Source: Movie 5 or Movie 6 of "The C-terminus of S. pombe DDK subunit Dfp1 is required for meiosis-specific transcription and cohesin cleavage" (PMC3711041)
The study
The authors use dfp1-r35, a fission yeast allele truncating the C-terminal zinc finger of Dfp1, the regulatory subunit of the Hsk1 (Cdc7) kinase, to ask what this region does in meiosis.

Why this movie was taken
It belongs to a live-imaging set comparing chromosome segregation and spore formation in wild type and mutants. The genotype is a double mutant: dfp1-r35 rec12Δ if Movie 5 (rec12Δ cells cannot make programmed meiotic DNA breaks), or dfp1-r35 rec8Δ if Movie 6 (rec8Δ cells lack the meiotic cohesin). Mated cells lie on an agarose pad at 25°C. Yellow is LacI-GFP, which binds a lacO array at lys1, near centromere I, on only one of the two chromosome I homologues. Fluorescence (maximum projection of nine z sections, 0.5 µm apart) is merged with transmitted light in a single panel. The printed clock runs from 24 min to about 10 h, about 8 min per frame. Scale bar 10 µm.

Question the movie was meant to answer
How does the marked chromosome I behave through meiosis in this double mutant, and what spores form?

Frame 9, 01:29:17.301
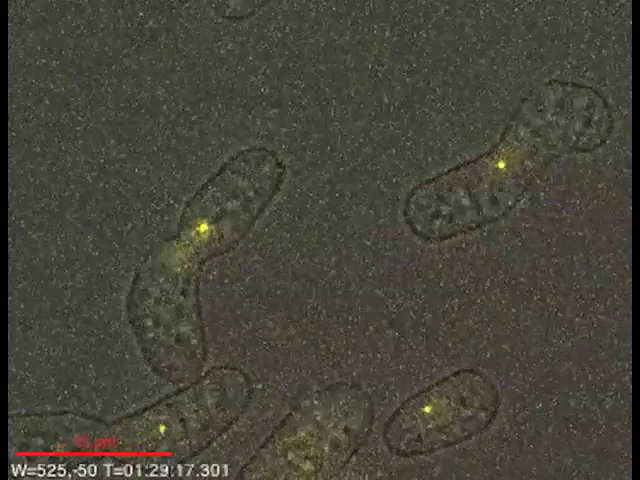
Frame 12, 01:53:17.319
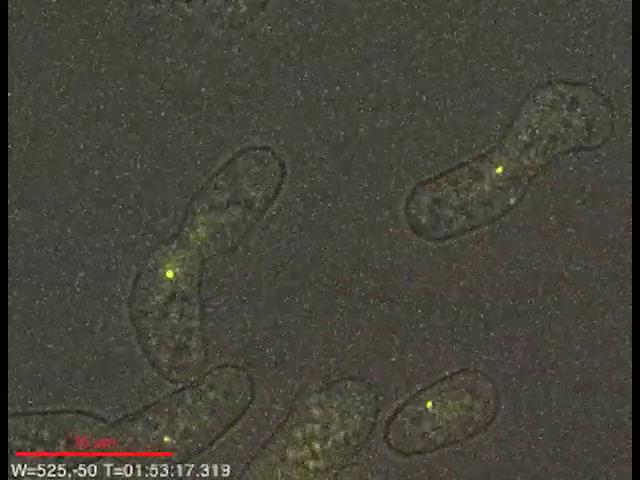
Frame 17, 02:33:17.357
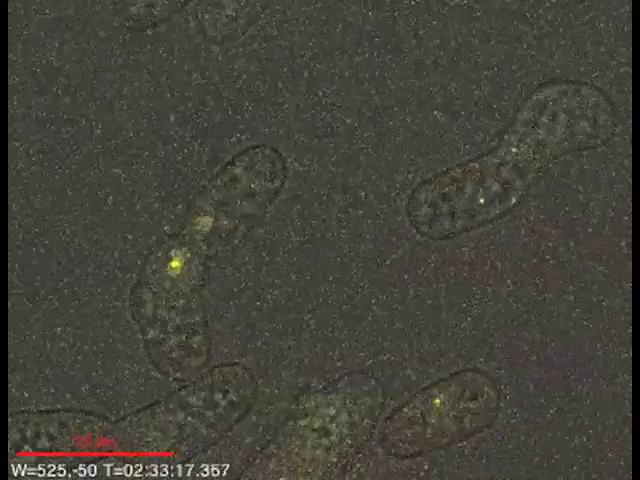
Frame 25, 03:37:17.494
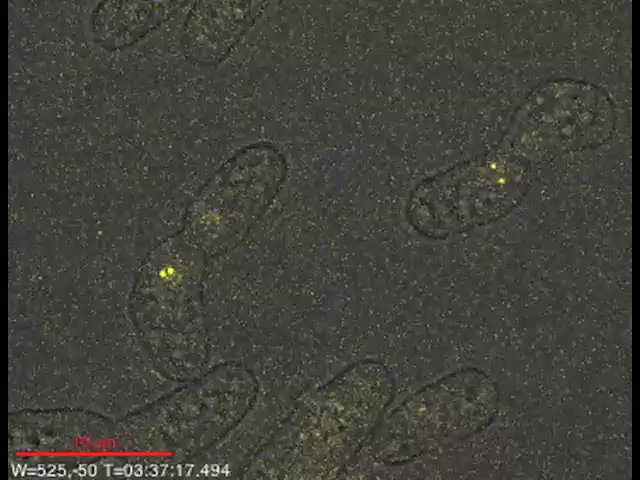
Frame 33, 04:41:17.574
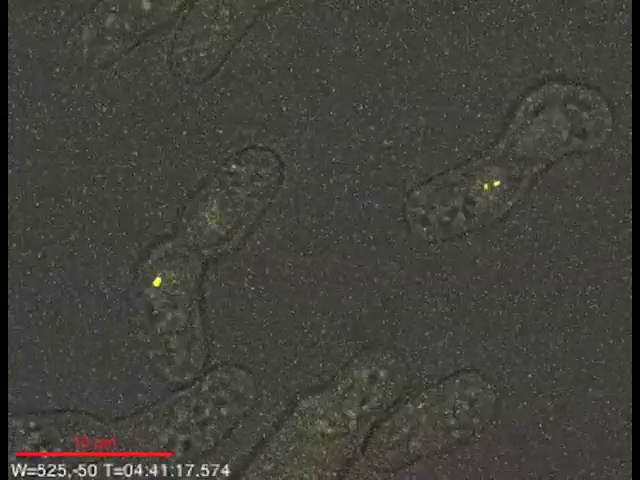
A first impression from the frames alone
Lys1 sisters are stretched about 3.8 µm apart at the first division, then return into one nucleus. Seen: one bright focus near the neck becomes two dim dots at 2:25, about 3.8 µm apart at 2:33. They are about 1.8 µm apart by 2:57 and 1 µm by 3:37, and both stay in one nucleus afterwards. Inference: the sister kinetochores were probably attached to opposite poles of the first spindle while a tether (protected pericentromeric cohesin, or unresolved DNA after a replication defect) held and recoiled. Established: univalents formed without recombination can biorient their sisters at meiosis I and lag. A failed equational split hidden inside an apparently reductional outcome would be missed by endpoint scoring. Caveats: one zygote, dim dots, and a persistent dot on the cell edge lies near the far dot.

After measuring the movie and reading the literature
Sister chromatids part, then come back together
In one of two yeast zygotes in this mutant movie, the two copies of a marked chromosome moved almost 4 micrometres apart and came back to about 1 micrometre, but the movie cannot say firmly which meiotic division this was or why it reversed.

What cannot be tested comes first. The movie has no marker for spindle, poles, nuclear envelope or cohesin, and the event is one zygote of two. The cause of the return and the identity of the division therefore stay open.

What is seen is solid in outline. A single focus becomes two dots 2.7 µm apart at 2:25 and 3.85 µm at 2:33. They are 2.2 µm apart at f19, 1.8 at 2:57 and 1.0 at 3:37. At f16-17 both dots stand well above other peaks inside the cell, and the edge dot is a separate third dot. The path is weaker at f18, where the lower dot is lost, and at f19-20, where it is marginal. The dots are also nearly colourless at their widest. The authors nevertheless print this zygote with two distant dots.

The closing goes further than in two wild-type pairs, which stayed at or above about 3 µm after anaphase II, although one of them did approach from 5.5 to 3.0. By eye, none of five other movies showed a return to 1 µm, but coarse sampling, drift and crowding make this a weak negative.

Which division? The authors' panels put one focus under 'Meiosis I' and the split under 'Meiosis II'. A compact glow in the other partner at f14 lies where the second nucleus appears at f25, and the bent neighbour divides at about that time. I therefore slightly favour a failed second division, about 50%. The measurements against this are real. The f13 patch is no brighter than cytoplasm in the same frame, the f14 place was as bright at f11, and cytoplasm elsewhere reaches similar values later. The interval is only 24-32 min, against about 50 in one wild-type zygote, and the dots reopen to 1.4 µm at f37, which could be a later attempt. The first reader's version, a first-division univalent pulled both ways, remains at about 40%. It resembles published transient sister splitting in rec12Δ, which Sgo1 keeps from becoming separation.

The source paper shows the frames in Fig. 5A, and this fixes the genotype as dfp1-r35 rec12Δ. The passages read do not discuss a reversal, and Table S6 has no class for it. What is new is narrow: one measured reversal in a printed cell. Filming poles and lys1 together at 1-min intervals would show whether one or two spindles formed, and counting zygotes would show whether it recurs.

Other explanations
(a) First reader's: bioriented univalent at anaphase I, held by a tether, about 40%. FOR: rec12Δ genotype; published transient splitting of sister centromeres in metaphase I, more frequent in rec12Δ, with Sgo1 preventing equational outcome (PMC8061696); the short interval; the ambiguous second glow; the later reopening. AGAINST: authors' 'Meiosis II' label; f14 patch. Tether untested.
(b) Normal approach of separated nuclei after anaphase, about 5%: wild-type pairs measured 5.5, 4.05, 3.8, 3.9 and 3.0 µm (f10-14) and 4.6-5.6 µm (f13-18), from peaks in checks paired by hand; the first pair does approach substantially, so the difference is in how far.
(c) Noise, codec or edge dot at f16-17, about 3%: contrast above other in-cell peaks, edge dot resolved separately, frame printed by the authors. Doubt remains because the dots are colourless.
(d) Rotation or arm stretching, about 2%: projection can shorten a real distance, so some of the closing could be rotation in z; it cannot create the 3.85 µm.

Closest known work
Nearest paper opened: PMC8061696 (passages). Same: sister centromeres split transiently in meiosis I without recombination, and Sgo1 prevents equational segregation. Differs: metaphase, seconds-scale imaging with pole and securin markers, no dfp1-r35; split size not compared. Its reference 28, the earlier report, was not found. PMC3711041 (opened): prints the split and the close dots; its class C (two divisions, two nuclear bodies in one spore, rec12Δ) is a near outcome but differs if both copies here share one nucleus. PMC1931489 (abstract only): Pcs1/Mde4 prevent merotelic attachment in mitosis and meiosis II. PMC2483520 (not available): title only. What is left as new: the measured closing from 3.85 to about 1 µm in one dfp1-r35 rec12Δ zygote, unremarked in the passages read.

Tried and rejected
Far dot as the edge dot: rejected, both resolved in the same frames. Repeated frames: none. Loss of glow at f16-20 as an anaphase II sign: not used, since colour is compressed, there is a jump at f25, and the bent zygote dims at its own first division. f13 upper patch as proof of a second nucleus: withdrawn, cytoplasm in the same frame is as strong. Automatic pairing in rec12Δ: dots were detected but drift and crowding prevented safe linking. One search for failed meiosis II gave no matching title or abstract opening; ten searches were not exhausted, so absence in print is not shown.

